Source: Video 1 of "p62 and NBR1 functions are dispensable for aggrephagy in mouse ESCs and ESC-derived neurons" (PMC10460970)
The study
The authors use CRISPR/Cas9 to put a fluorescent tag on the endogenous p62 gene of mouse embryonic stem cells, make p62 and NBR1 mutants and knockouts, turn the cells into neurons, and test what these receptors do in the selective autophagy of protein aggregates.

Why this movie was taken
It is part of the basic description of the tagged line with otherwise wild-type p62, without mutation. The cells are living neurons at day 21 of differentiation in vitro. Red is mScarlet–p62, expressed from the endogenous gene. Green is DAPGreen, a dye that fluoresces when incorporated into autophagosomes and lysosomes, here applied for 5 h. Yellow or orange means both signals overlap. Single merged view, spinning-disk microscope, 63x objective, 37°C. The total time is 6 min over 79 frames (about 4.6 s apart if evenly spaced; the interval is not stated). Scale bar 20 µm.

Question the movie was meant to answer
Where is endogenous p62 in live neurons, how does its signal behave over minutes, and how does it relate to the DAPGreen signal?

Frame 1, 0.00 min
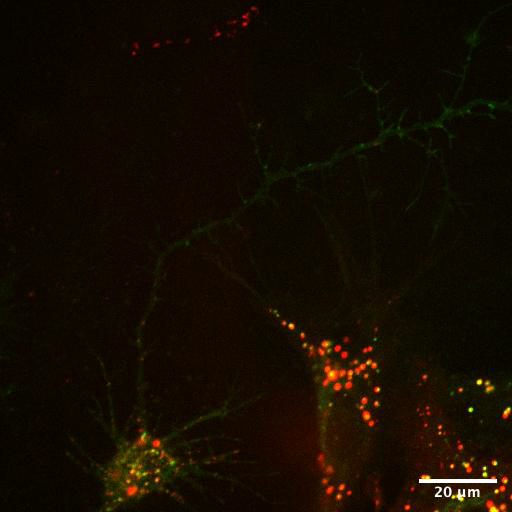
These are living stem-cell-derived neurons in which p62, tagged at its own gene, reports the cargo side of selective autophagy. From other work, p62 binds ubiquitinated proteins, gathers them into condensates, and links them to LC3 on the growing autophagosome membrane; p62 is then degraded with its cargo after fusion with lysosomes. DAPGreen marks the membrane side, both autophagosomes and autolysosomes (PMC5947577), so overlap suggests p62 on or inside autophagic compartments, while p62 alone could be condensates not yet enclosed, or compartments that took up little dye. The movie asks where p62 sits and how these bodies move or change over minutes.

At the start, p62 is concentrated in discrete bodies, mostly in the cell bodies. One compact soma holds many small, mixed-signal puncta and a few large p62-rich ones, and extends a long, branched neurite with faint DAPGreen and little p62. The neighbouring cell packs round bodies, some over 1 µm wide, around a punctum-poor area that is probably its nucleus, and into the base of a thin process. Many carry both signals in varying ratios; these are probably autolysosomes, where mScarlet may outlast p62 itself. A distant row of p62 puncta with little DAPGreen shows no neurite outline beneath it, so it may lie in a process too dim to see or be residue outside living cells. One frame cannot show flux or transport.

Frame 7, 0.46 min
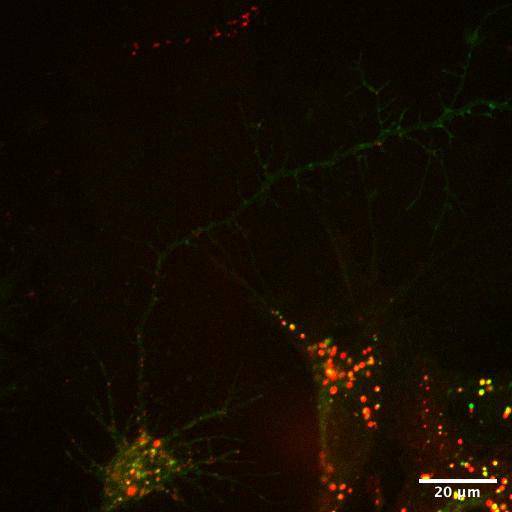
The neurons are keeping most of their large p62 bodies in place while moving smaller ones around them. In the crowded soma, most round bodies shift by about a micrometre or less over 28 s and largely keep their size and signal ratio, with no clear fusion, splitting or loss. Crowding and drag probably confine them. One large body at the edge of the probable nucleus has begun a slow drift of about 1.4 µm.

In the dim neighbouring cell, small p62-rich puncta with little DAPGreen regroup from a loose cluster into a line a few micrometres long. That suggests movement along a cytoskeletal track, although individual puncta cannot be followed with certainty. In the next cell, a close group of double-labelled compartments also rearranges without obviously merging.

Nearby, a DAPGreen-rich compartment that has carried p62 since the start jumps nearly 2 µm within seconds. Its two signals now sit side by side only because it moved between the two exposures, with DAPGreen on the leading side; this is one moving compartment, not a p62 body touching a membrane. The distant p62 row stays put, so those bodies are not in transport over this interval.

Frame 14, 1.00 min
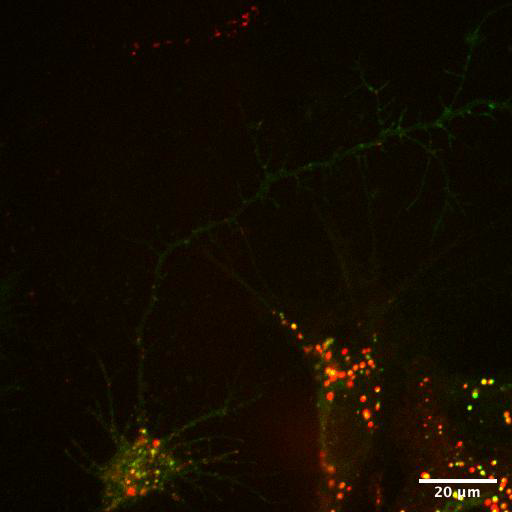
The neurons are still shuffling their p62 bodies locally, with no clear formation, fusion or loss over these 32 s. In the cell with double-labelled compartments, one of a close trio moves nearly 2 µm from the other two, which stay paired, so the group had been neighbours rather than a fused organelle. The nearby DAPGreen-rich compartment has stopped after its jump, and its p62 and DAPGreen coincide again, then it slips back by about a micrometre. It gains and loses nothing visible on the way.

In the dim cell, the line of p62-rich puncta breaks up into a loose scatter. This weakens my earlier case for track-guided movement; short back-and-forth motor runs or cytoplasmic jostling fit as well.

In the crowded soma, the large p62 body already drifting goes on by almost 2 µm over the probable nucleus's edge, slowly and without jumps, while most others hold position, as do the chain at the process base and the distant p62 row. Large bodies are thus restrained, but not immobile.

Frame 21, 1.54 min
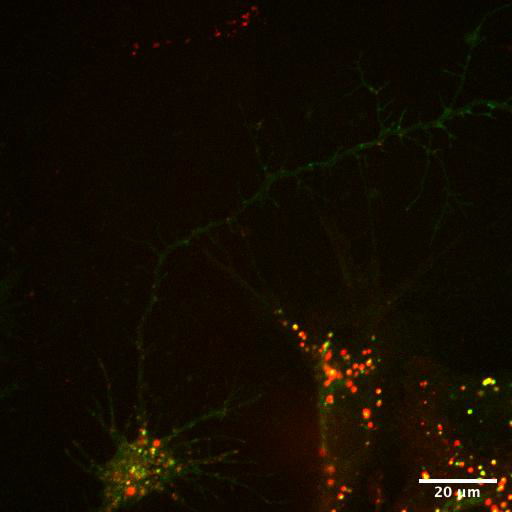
The neurons are now making short, selective displacements of even large p62 bodies. In the crowded soma, a p62-rich body beside the nuclear area holds still for about 15 s, then moves roughly 3 µm toward the cluster above the probable nucleus over the next 20 s. Its large neighbours stay put, which argues against bulk cytoplasmic flow and for a local pull, probably by a motor after release from a tether. At the process base, another p62-rich body leaves the soma and runs outward, covering more than 5 µm in about 28 s before reaching the bodies already there; a steady run into a process also fits a motor.

In the double-labelled cell, the compartment that had left the trio returns to the remaining pair, crossing about 4 µm in about 14 s and making a tight, brighter cluster. Its p62 and DAPGreen separate briefly on the way, as expected for something moving between exposures. Returning to the same partners makes contact look reversible; whether they fuse cannot be told at this resolution, so this is not evidence of new p62 delivery. The separate DAPGreen-rich compartment stays nearby.

The distant p62 row stays fixed, so mobility differs between sites.

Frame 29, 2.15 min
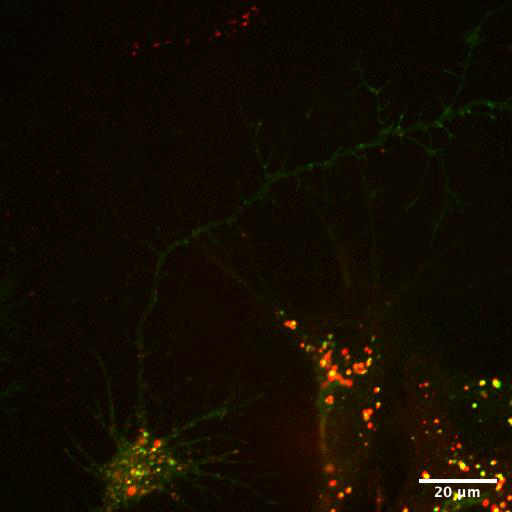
The neurons are gathering p62 bodies into tighter groups in one place while separating them in another. At the process base, p62-rich bodies close up on a double-labelled neighbour within about 20 s; the group then creeps outward, leaving a compact cluster displaced up to about 4 µm from the soma. This supports the outward movement noted earlier and suggests motor traffic, although the track is not visible. Above the probable nucleus, large bodies crowd into short chains that still look lobed, so contact is clearer than fusion.

In the double-labelled cell, the tight cluster reopens: over the last 20 s, compartments separate by 3–4 µm, and one group becomes compact and brighter. At least some of that earlier clustering was therefore reversible contact.

The branched neurite carries p62 too. Near its soma, a faint double-labelled punctum drifts about 2 µm somaward, and farther out another steps about 2 µm from the shaft into a short side protrusion and stops.

One p62 body at the crowded soma's edge disappears within about 15 s. Movement out of focus is likelier than degradation, which should not erase mScarlet so quickly. The distant p62 row remains in place.

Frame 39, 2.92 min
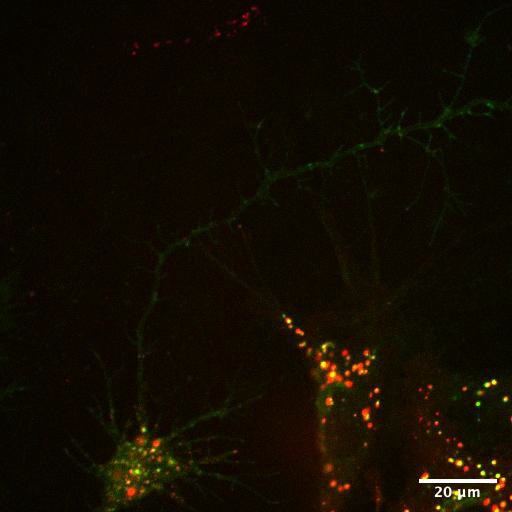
The neurons are now loosening several of the tight p62 groups, which shows that much of the earlier gathering was reversible contact. At the process base, the compact cluster starts to stretch within about 10 s and ends as a single-file row. Its double-labelled body stays near the front while a p62-rich one lies about 3 µm closer to the soma. Outward movement has therefore stalled, and the lineup suggests bodies confined in a narrow process, perhaps sharing a microtubule track. Above the probable nucleus, the crowded chains again resolve into separate bodies, weakening the case for fusion.

In the double-labelled cell, the bright compact group also splits within about 10 s, and two compartments later meet side by side. A neighbouring DAPGreen-rich body barely moves.

A curved, double-labelled structure about 3 µm across appears only at the end, above the nuclear area. It is probably clustered or moving compartments; an engulfing membrane cannot be claimed from this. The distant p62 row stays anchored.

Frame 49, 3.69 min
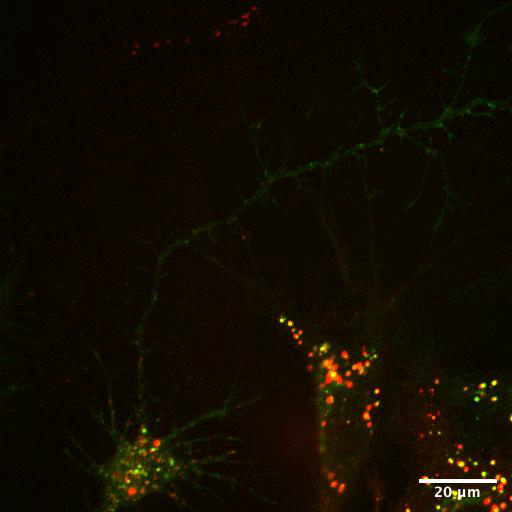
The neurons now send an autophagic compartment past its stalled neighbours. At the process base, a double-labelled, DAPGreen-rich compartment leaves the soma side and runs about 8 µm outward in some 37 s, overtaking the p62-rich bodies and then the leading double-labelled one, which stays within a micrometre. It has just stopped ahead of them. An individual run past stationary neighbours fits a motor, and it shows that bodies can pass here, so narrow single-file confinement does not explain the stall.

In the double-labelled cell, the side-by-side pair parts within about 25 s. Another compartment creeps toward them and then covers about 1 µm in about 5 s, ending roughly 3 µm from its start; this pause-and-run pattern fits brief motor attachment. The DAPGreen-rich body moves about 1 µm toward the group without visibly gaining p62, so proximity has not produced detectable cargo delivery.

Above the probable nucleus, the curved structure opens within about 15 s and becomes an irregular cluster, favouring shifting neighbours over an engulfing membrane. Large p62 bodies below it crowd together again but remain lobed.

A faint p62 punctum in a thin neurite now lies about 3 µm along from one seen earlier, possibly the same body in transit. The distant row has not moved.

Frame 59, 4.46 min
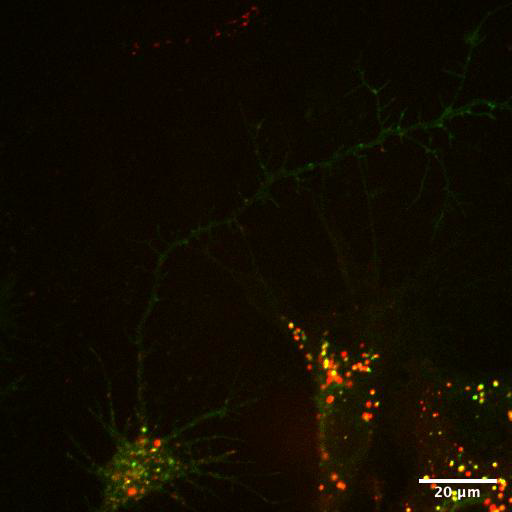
The neurons are now moving autophagic compartments back toward the soma. At the process base, the DAPGreen-rich compartment that had run outward turns round, passes the next double-labelled body, which stays put, and threads between the p62-rich ones, retracing nearly 8 µm in about 37 s. Reversal along the same path is what opposing motors on one cargo would give; dynein is a candidate, since in axons of other neurons autophagosome traffic is mostly somaward and dynein-like (PMC11455771). In the compact cell's branched neurite, a faint p62 punctum also begins a somaward run, about 4–5 µm in the last 20 s.

In the double-labelled cell, one compartment waits about 30 s, then covers roughly 2.5 µm to join the DAPGreen-rich body, again pause and run. At the dim cell's edge, a p62-rich punctum drifts about 3 µm toward the double-labelled group, mostly in the last 25 s, so the cell it belongs to is unclear where the two meet.

Beside the nuclear area, two large p62 bodies come together within about 25 s and stay in contact; fusion or overlap cannot be separated. The possible traveller in the thin neurite is no longer clear, while the distant row remains in place.

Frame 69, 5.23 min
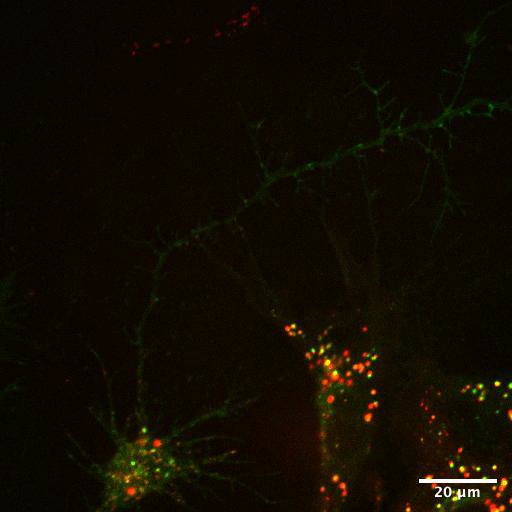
The neurons are still moving individual p62 bodies in short runs, now with clearer examples of p62-rich bodies travelling on their own. Above the probable nucleus, one with little DAPGreen stays still for about 14 s, moves over 2 µm away from the cluster in about 10 s, then creeps on to roughly 4 µm. Its neighbours hold position, so bulk flow cannot explain it; a brief motor run fits. Whether it is a bare condensate or is enclosed by a membrane with little dye remains open.

The p62-rich punctum that set out from the dim cell's edge covers about 2 µm more, pauses, then reaches the double-labelled group without detectable signal mixing. It therefore probably belongs to that cell, which must overlap the dim one at their border.

At the process base, trailing p62 bodies close up on the leaders within about 25 s. The DAPGreen-rich compartment probably continues about 5 µm to the soma, although it dims on the way, so a wide gap opens behind the group. In the branched neurite, the faint p62 punctum pauses, then moves on, about 6–7 µm nearer its soma. The paired large bodies still look lobed and the distant p62 row stays in place.

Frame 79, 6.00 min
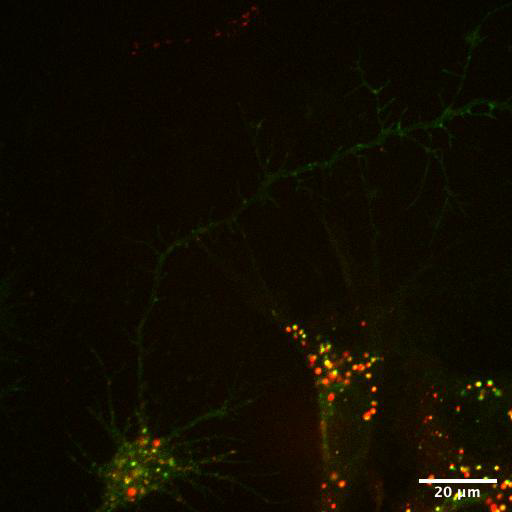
The neurons end the movie still trading neighbours among their autophagic compartments. At the process base, a p62-rich body leaves the outer group and runs about 4 µm somaward in about 14 s, meeting the DAPGreen-rich compartment that is now coming outward again. They touch for one frame, then both move outward, the DAPGreen-rich one over 3 µm, and end about 2 µm apart as distinct bodies. Opposite runs in one process point to individual motors, and the meeting left no visible transfer.

In the double-labelled cell, the p62-rich body that had travelled in leaves again, reaching roughly 5 µm away by about 30 s, and still has little DAPGreen. A DAPGreen-rich body slides nearly 3 µm along the group and dims, probably leaving focus. In the branched neurite, the faint p62 punctum nears the soma, some 5 µm farther on. The large pair beside the nuclear area remains lobed, and the distant p62 row never leaves its place.

Over six minutes, endogenous p62 therefore occupies persistent bodies, many sharing DAPGreen, with position changing far more than composition. The mScarlet signal falls by about a quarter in most regions while DAPGreen holds, which suggests bleaching. Formation, fusion and degradation were not clearly seen, so flux remains unmeasured.

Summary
P62 gathers ubiquitinated cargo into condensates and links it to LC3 on growing autophagosomes, as known from other work. In these neurons, endogenous p62 occupied discrete bodies in the cell bodies, at process bases and, sparsely, in neurites (0.00 min). Many also carried DAPGreen, in ratios that varied between bodies and between cells. Over six minutes the neurons mainly repositioned these bodies. Large ones stayed nearly still or moved singly while their neighbours held place, with runs of about 3 µm by 1.54 min and up to 4 µm by 5.23 min; brief motor pulls are likely. At one process base, bodies moved outward and gathered (1.54–2.15 min). A double-labelled compartment then ran about 8 µm outward past the others (3.69 min), reversed over the same path (4.46 min), and came out again by 6.00 min. In the branched neurite, a faint p62 punctum made a long somaward journey, probably about 17 µm (4.46–6.00 min). In the double-labelled cell, compartments repeatedly met and parted, and a p62-rich body joined the group (5.23 min) and left it (6.00 min). A distant p62 row never moved. Formation, fusion and degradation were not clearly seen.

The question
The movie answers partly. Location is clear: p62 is punctate, mostly somatic, and sparse along the branched neurite (0.00 and 6.00 min). Its behaviour over minutes is also fairly clear: bodies persist and make intermittent, individual moves in both directions (1.54, 3.69, 4.46 and 6.00 min), although identities are sometimes lost between frames. The relation to DAPGreen is only partly resolved. Many bodies overlap, others are p62-rich or DAPGreen-rich, and contacts produced no visible mixing (5.23, 6.00 min). On fast movers the two signals separate for a frame because they were exposed in turn, so a brief offset is not evidence of two bodies (0.46 min). Overlap cannot separate autophagosomes from lysosomes, or p62 inside from p62 alongside. mScarlet may also outlast degraded p62, as red proteins resist lysosomal proteolysis (PMC9385206), so flux remains unmeasured.

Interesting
1. The distant p62 row has little DAPGreen and stays fixed throughout. No neurite outline shows beneath it, and in a companion movie of the same line most p62-channel spots lying off the cells are also motionless. It could be residue outside living cells, or anchored bodies in a very thin process. Immobility is certain; identity is not. A membrane or tubulin marker would show whether a neurite is there, then FRAP, LC3 and LAMP1 labelling would identify the bodies.

2. p62-rich bodies with little DAPGreen make pause-and-run moves (5.23, 6.00 min), and a double-labelled compartment reverses along one process (3.69, 4.46 min). Opposing motors on one cargo would explain the reversal; p62-rich bodies may be compartments the dye missed, or condensates hitchhiking on other organelles. I am fairly confident of the runs, not the mechanism. Faster imaging with microtubule and membrane markers, plus nocodazole or dynein inhibition, would test it.

3. Neighbouring cells differ in p62-to-DAPGreen ratio, and the crowded soma looks more DAPGreen-rich by 4.46–6.00 min. The cell difference is clear and may reflect autophagic state, cell type or dye uptake. Much of any drift in ratio is probably mScarlet bleaching, because its signal falls by about a quarter in most regions, even in the motionless row, while DAPGreen holds. The crowded soma and its process base also gain DAPGreen, about 15% in the soma, which could be arriving compartments or focus. Bleach-corrected ratios of tracked bodies, with and without bafilomycin, would help.

